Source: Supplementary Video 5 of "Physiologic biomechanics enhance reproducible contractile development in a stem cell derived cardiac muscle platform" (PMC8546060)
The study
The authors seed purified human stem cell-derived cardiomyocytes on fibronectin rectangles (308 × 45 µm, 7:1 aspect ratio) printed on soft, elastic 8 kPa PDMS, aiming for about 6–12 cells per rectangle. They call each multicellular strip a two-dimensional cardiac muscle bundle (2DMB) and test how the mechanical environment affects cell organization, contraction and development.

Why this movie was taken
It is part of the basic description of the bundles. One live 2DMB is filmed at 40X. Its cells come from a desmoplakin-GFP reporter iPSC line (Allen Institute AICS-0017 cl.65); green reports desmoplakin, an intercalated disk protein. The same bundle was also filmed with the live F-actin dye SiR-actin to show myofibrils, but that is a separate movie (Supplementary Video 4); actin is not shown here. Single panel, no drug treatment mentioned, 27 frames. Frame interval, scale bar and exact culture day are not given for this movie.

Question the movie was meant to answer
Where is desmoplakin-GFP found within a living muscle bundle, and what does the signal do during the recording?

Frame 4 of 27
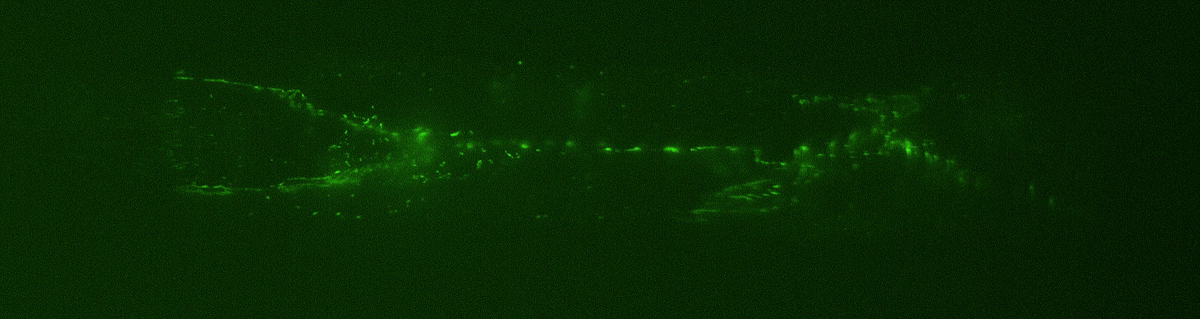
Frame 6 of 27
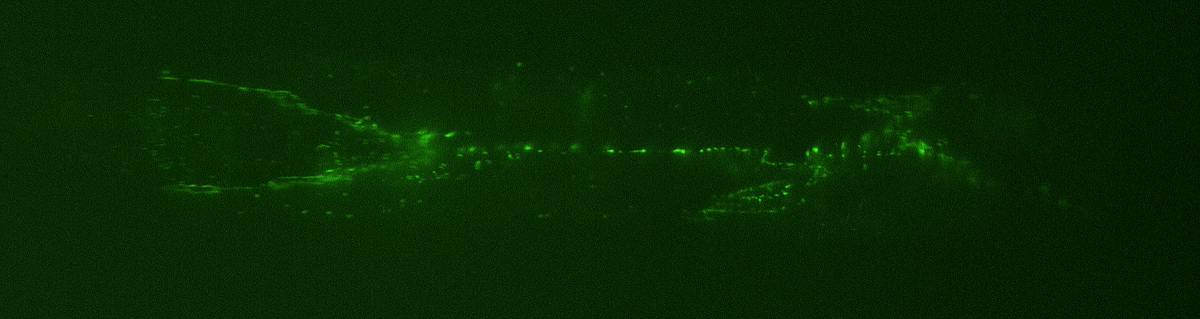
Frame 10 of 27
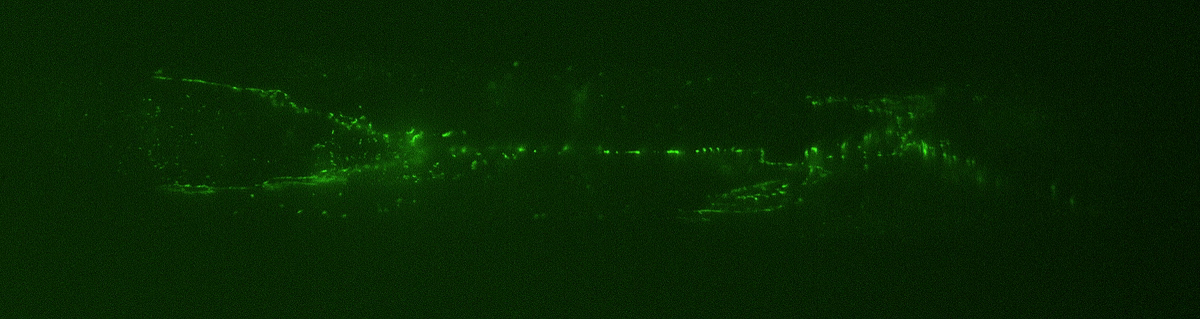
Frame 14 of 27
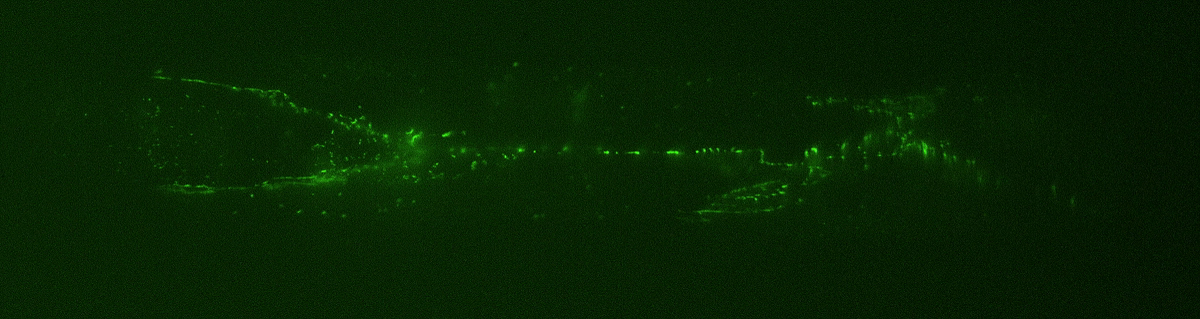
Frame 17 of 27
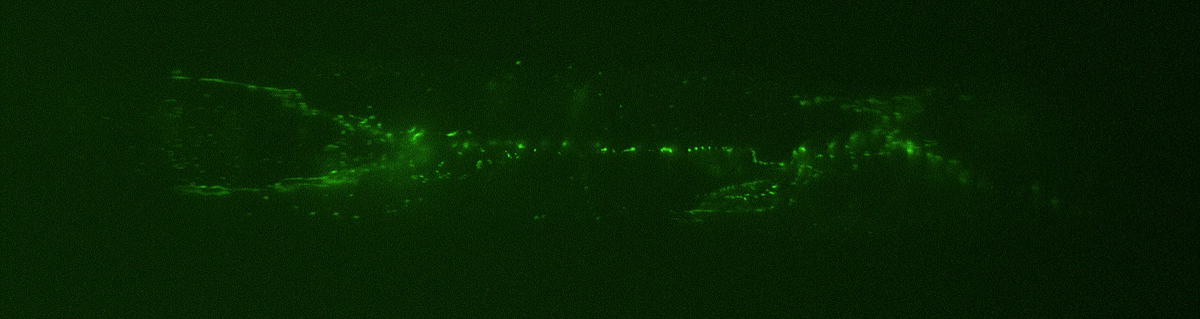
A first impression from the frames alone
A piece of the end-cell border is stretched beyond its resting length during relaxation in both beats. Seen: rough close-up readings put the spacing between these two landmarks at about 65 px at rest. It falls to about 51-52 px at peak shortening (frames 3 and 18), then overshoots to about 72-78 px in frames 5-6 and 20-21 before returning to rest. The notes report the apex swinging past rest, but not that this border segment itself becomes about 10-20% longer than at rest. Inference: the early-relaxing left cell is pulled out by the later-contracting cells to its right, a small analogue of the stretch of early-relaxing segments known in asynchronous heart muscle. Repeated overstretch could load desmosomes and titin at this end most. Alternative: the two landmarks belong to different cells or layers that slide, so the spacing change is shear rather than cell strain.

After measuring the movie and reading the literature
Overstretch at one fork looks mostly like sliding
In one beating strip of human heart cells, two junction spots that move 10-20% too far apart during relaxation relax at different times and probably slide past each other, while the longer cell border through that place exceeds its resting length by only about 1-3%.

A heart cell that relaxes early can be stretched by one still contracting. The first reader proposed this at the left fork of one bundle: a border piece 10-20% longer than at rest during relaxation. The tests that would prove it, sarcomere length and a marker of which cell owns each plaque, cannot be run on this movie.

The spacing change itself is real. Between the cluster and the innermost plaque, 4 of 4 cluster plaques come 15-26% closer at peak and overshoot rest by 11-24% in 2 of 2 beats. The overshoot is about 5 px against a synthetic tracking error of at most 0.33 px.

Its reading as border stretch is weaker. The cluster relaxes early; the innermost plaque and apex relax late. Pairs with the early plaque on the left appear stretched (median +12%, n=26), pairs in the reverse order appear compressed (-14%, n=17), and pairs within one class change little (n=22 and 53). Simple stretch should not depend on order; sliding does. This test is partly circular because motion defined the classes, and intermediate plaques were left out. Among close neighbours, the 7 usable pairs with the largest differences change sign in both beats in 5 of 7, but clearly in only 2 of 7; most of the 78 neighbour pairs barely differ. Sliding is thus local, and timing is graded rather than two clean groups.

A smaller stretch probably remains. Border pairs spanning the place gain 1-3%. A seven-plaque slope gives +3.4% at frame 6 and +2.7% at frame 21 but +0.2% at frame 5. Actin in the same bundle reaches +4.8 and +4.9% in one band, less in another. Against a tidy figure, one short border pair gains 4-9%. Against a special site, similar excess appears on the lower branch, further left, and in lower-edge actin. The one other bundle shows none, in a coarse test.

The best explanation is local shear between differently timed, overlapping cells or layers, plus slight stretch of earlier-relaxing border. Cell identity, cause and any load on desmosomes or titin are untested. Tilt in depth cannot be excluded.

The source paper reports stretch only in nonpatterned cells and plots whole-bundle shortening. The nearest paper opened models weaker cells stretched by neighbours; others show late sarcomere overextension and tensile and shear strain maps. What is left as new is modest: reversing relative motion of labelled desmosomal plaques in one bundle. Membrane label with fast depth imaging at this fork would decide.

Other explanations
1. One border segment truly stretched 10-20% (first reader). For: overshoot in 2 of 2 beats; (342,123)-(372,132) gains 4-9%. Against: border pairs spanning the place gain 1-3%; swapping landmark order flips the sign. Probability 0.12.
2. Sliding only, no border stretch. For: slope at frame 5 is +0.2%; the fit has 7 plaques in two groups with a gap from x 342 to 386; positive gradients also occur elsewhere, so it may be uneven timing rather than one stretched piece. Against: intervals at frames 6, 20 and 21 exclude zero; actin agrees in sign. Probability 0.3 (overlaps with the main reading).
3. Tracking, blur, drift or focus artefact. For: strong blur at frames 5-6 and 20; some tracks in this cluster failed. Against: synthetic error at most 0.33 px; same sign in sharper frames 7, 21 and 22; two beats. Under 0.05 for the claimed pair; about 0.2 for (372,132).
4. Height tilt or parallax in widefield rather than sliding between cells. For: apex is bright and diffuse. Not separable from layer shear with this movie.

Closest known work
Nearest: PMC9299844 (opened by keyword). hiPSC-CM monolayers on rigid surfaces, with a model in which cells with lower calcium are stretched by neighbours; the authors report no heterogeneous movement on flexible collagen. Same kind of event; differs in substrate, phase and absence of a junction label.
PMC8546060 (source, opened): stretch by stronger neighbours in nonpatterned cells only.
PMC13574337 (opened by keyword): in single micropatterned hiPSC-CMs, sarcomeres overextend, often at the end of contraction, but whole myofibrils never exceed rest. Same phase; differs in scale.
PMC6895104 (opened by keyword): tensile and shear strain maps in beating cardiomyocyte tissue at maximum displacement. Same quantities; no junction label, not relaxation.
PMC10545490 (opened by keyword): iPSC-CM junction assembly with PKP2 variants; the passage returned has no plaque motion.
PMC4512705 (abstract only): model of contraction heterogeneity in the asynchronous heart.
PMC10355805: not available.
Left as new: only the labelled-desmosome view of a local, reversing relative motion, in one bundle.

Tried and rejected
Wide-window tracking jumped between similar plaques and was replaced by sequential blur-matched tracking. Plaque (348,127) still failed at frames 2-3 and 17-18; its 3 entries among the 10 neighbour pairs are dropped. (341,115), used in 3 of the 7 kept pairs, is weaker (minimum correlation 0.74). The coarse actin grid aliased on parallel fibrils and was replaced.
Measurements against a special site or a simple reading: the lower branch right of x 310 gives +1.8/+1.9/+2.8/+1.3% at frames 5/6/20/21; the border further left, x 245-300, gives +2.1±1.4/+0.6±1.2% then +4.5±1.5/+3.7±0.7%; actin x 260-340, y 115-150, gives +5.2% at frame 21, and the actin lower edge, x 430-520, gives +2.6/+2.3% at frames 5/20. Small excess is therefore not unique to this segment and differs between beats. Lower-edge actin is noisy (n=27-30).
Not run: sarcomere length (not resolved by eye in Video 4; no automated attempt), layer separation in depth, band-by-band strain in Video 3. Videos 1, 2 and 7 not opened (10X fields or delamination, per captions).

